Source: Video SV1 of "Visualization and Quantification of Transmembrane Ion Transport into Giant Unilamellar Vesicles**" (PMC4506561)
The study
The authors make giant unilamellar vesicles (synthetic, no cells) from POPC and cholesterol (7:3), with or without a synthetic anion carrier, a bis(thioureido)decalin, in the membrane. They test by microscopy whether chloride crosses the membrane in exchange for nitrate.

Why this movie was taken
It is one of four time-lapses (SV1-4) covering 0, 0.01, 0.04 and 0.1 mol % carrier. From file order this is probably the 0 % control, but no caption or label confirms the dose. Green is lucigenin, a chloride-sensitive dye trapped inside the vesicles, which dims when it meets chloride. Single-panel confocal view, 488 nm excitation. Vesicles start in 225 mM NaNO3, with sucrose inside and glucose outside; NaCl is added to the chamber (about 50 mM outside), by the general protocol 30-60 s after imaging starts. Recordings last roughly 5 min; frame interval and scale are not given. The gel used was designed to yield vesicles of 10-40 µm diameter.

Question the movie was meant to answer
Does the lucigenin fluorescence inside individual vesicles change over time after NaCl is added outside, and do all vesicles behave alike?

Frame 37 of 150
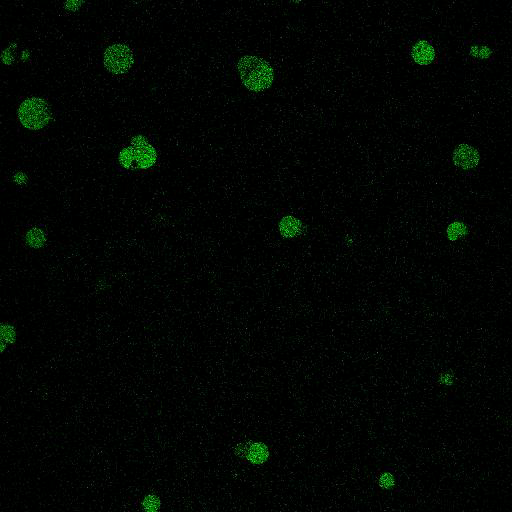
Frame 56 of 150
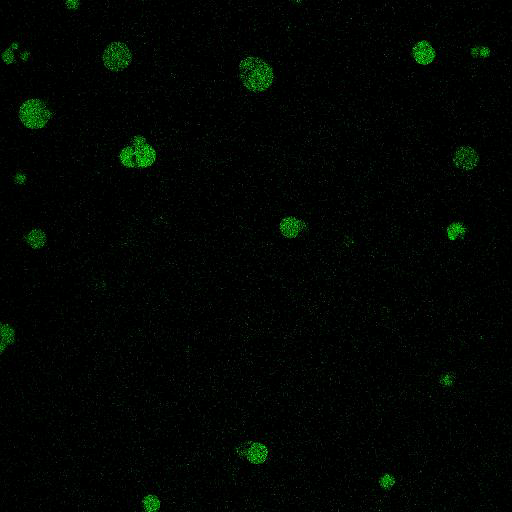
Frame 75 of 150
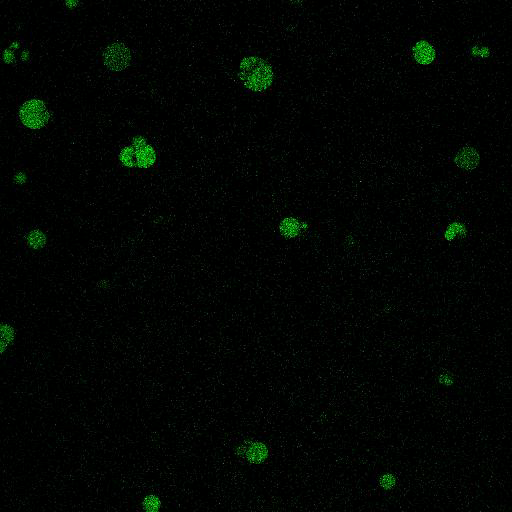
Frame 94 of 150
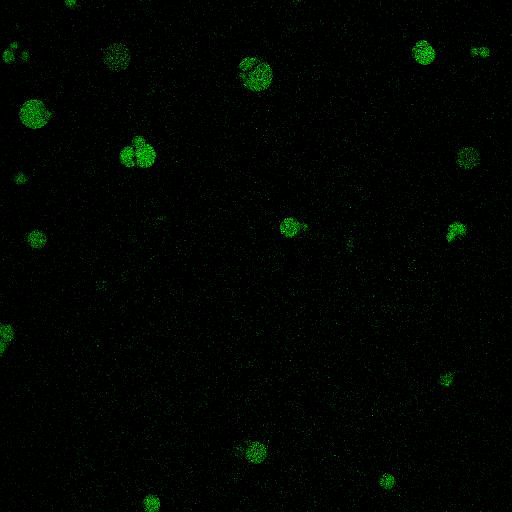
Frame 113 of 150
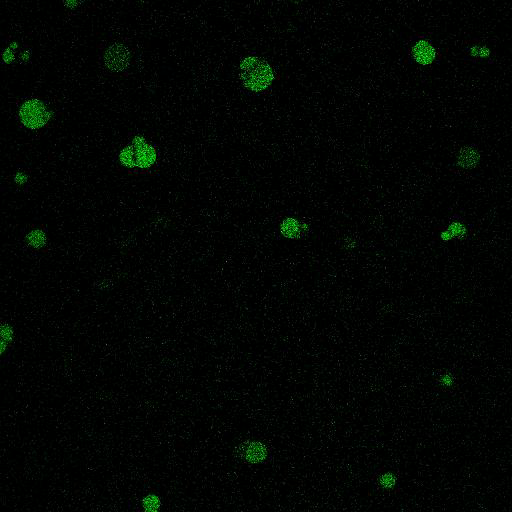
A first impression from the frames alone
Two vesicles dim with different kinetics: one stops, one continues at a nearly steady rate. In the frames, the vesicle beside the upper double loses most signal between frames 56 and 94, then holds a little under half of its start. The right-hand one falls slowly to the end. From the rough stepwise losses in the notes, inverse brightness of the right-hand vesicle rises almost in a straight line, while that of the other saturates. Under simple Stern-Volmer quenching, a straight rise is steady chloride influx and saturation is influx that ends. This suggests one path that stays open and one that closes. Roughly constant fractional loss would also fit steady dye leakage, so chloride is not established.

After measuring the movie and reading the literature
Two carrier-free vesicles dim; one stops, one continues
In the probable no-carrier control, 2 of 12 measured vesicles lost more than half of their dye signal after salt was added; one then levelled off while the other kept falling, and the movie cannot show whether chloride entered or dye escaped.

The cause of this dimming cannot be settled from the movie. It has one dye and no membrane label, and the only test left, curve shape, failed its control: in 9 of 17 vesicles with carrier, where chloride entry is the accepted cause, a plain exponential in brightness beat the saturating-chloride fit. What follows is therefore about behaviour, with mechanism inferred.

A bilayer without carrier should keep chloride out. Of 12 vesicles measured in this control, eight end at 0.91-1.32 of their level after salt addition and two fall modestly (0.68, 0.77). Two, A and B, fall to 0.45 and 0.42. A, beside the upper double, loses nearly all of that between frames 50 and 100 and then is flat (-0.02+-0.09% per frame). B, at the right, still loses 0.97+-0.10% per frame at the end; the other ten lie between -0.36 and +0.03. Frames are unique, unsaturated and nearly still after frame 27. A shifted copy of A's curve does not fit B. The first reader's observation is confirmed, as one vesicle of each kind.

The interpretation is only partly supported. A's levelling is real on raw data, and its plateau is far above the 0.05-0.10 reached by 16 of 17 carrier vesicles. But B's inverse brightness is not best described as a straight line, so steady chloride entry is not shown. After volume correction the contrast softens: A still declines by 0.18+-0.05% per frame, within the range of steady vesicles, and B mildly prefers a low plateau. The correction itself is trustworthy for a large steady vesicle (0.90) but not for small budding ones (0.52-0.70).

I favour a vesicle-specific leak that largely ended in A and persisted in B, at about 60%. Stray carrier is unlikely: A is the larger and faster, whereas carrier half-life grows with diameter, and all 17 carrier vesicles began dimming at frames 22-27, earlier than A. Bleaching is excluded by neighbours and by Fig. S11. The paper's leakage control used carrier vesicles and another dye.

The paper plots B as vesicle 5 in Fig. S1, and 1 of 13 in Fig. S2 falls similarly. A is visible but unnumbered, and the text reports no decay without transporter. Mixed leaky and tight giant vesicles are already known. What remains is a two-vesicle case, and a caution that the average of a carrier-free control can hide strongly dimming members.

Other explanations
1. Dye escape alone, ended in A and continuing in B (about 30%, overlapping with the above). For: B fits constant fractional loss on raw data. Against: that fit is not diagnostic. The carboxyfluorescein control used 0.1% carrier, five vesicles and another dye, so it does not cover these.
2. Nested or multilamellar structure protecting part of A's contents (about 10%). For: in Fig. 4c multilamellar vesicles with carrier keep more signal and two start slowly. Against: A looks uniform, and extra bilayers do not make a carrier-free vesicle dim. No membrane label here.
3. Stray carrier (about 5%). Against: larger A is faster, whereas carrier half-life grows with diameter; A's plateau is above 16 of 17 carrier vesicles. One slow carrier vesicle does end at 0.53, but it is still falling (-0.44+-0.04% per frame).
4. Focus or drift (<5%). Fitted edge width is steady (about 0.7-1.0 px); stage jumps end by frame 27.
5. Bleaching (<3%). Eight neighbours do not fall; Fig. S11 shows under 7% in 20 min.
6. Volume change: shrinkage should concentrate the dye, so it hides loss rather than causing it.

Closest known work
Nearest opened outside the source: PMC9364335 (passages read). Empty giant vesicles vary in dye leakage (leaky fraction never above 35%), and it cites Nishimura et al. 2014 (not opened) for coexisting high- and low-permeability populations. Same: vesicle-to-vesicle leak differences without a transporter. Differs: HPTS entry and adhesion; the passages read give no stopping-versus-continuing time courses.
PMC4506561 (source, read in full): B plotted, A not.
PMC12415194 (passages read): leakage that declines or stops before contents are gone, explained by relaxing asymmetry. Differs: peptide-driven, bulk dye assay.
PMC12686261 (passages read): review of ion transport in giant vesicles; names passive leak, not this behaviour.
Left as new: only the side-by-side time courses, one vesicle levelling off and one not, in one control field. Other hits were read as abstract openings.

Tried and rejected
Time-shifted single curve: rejected; time-scaled: poor. Straight 1/F for B: rejected on raw data, with an offset-dependent margin. Using curve shape to separate chloride from dye loss: abandoned after the carrier vesicles failed as a positive control. My earlier remark that B's fit favours dye leakage is withdrawn. Drift, saturation, repeated frames, bleaching: rejected as causes. A dye halo was judged undetectable by estimate, not measured. Rhodamine movies (SV5, SV6) and the 600-frame 0.01% movie were surveyed only for mean brightness and sample frames. Volume correction is approximate: steady vesicles 16 and 24 end at 0.70 and 0.52 of start after it, against 0.90 for vesicle 9, so it is unreliable for small or budding vesicles.

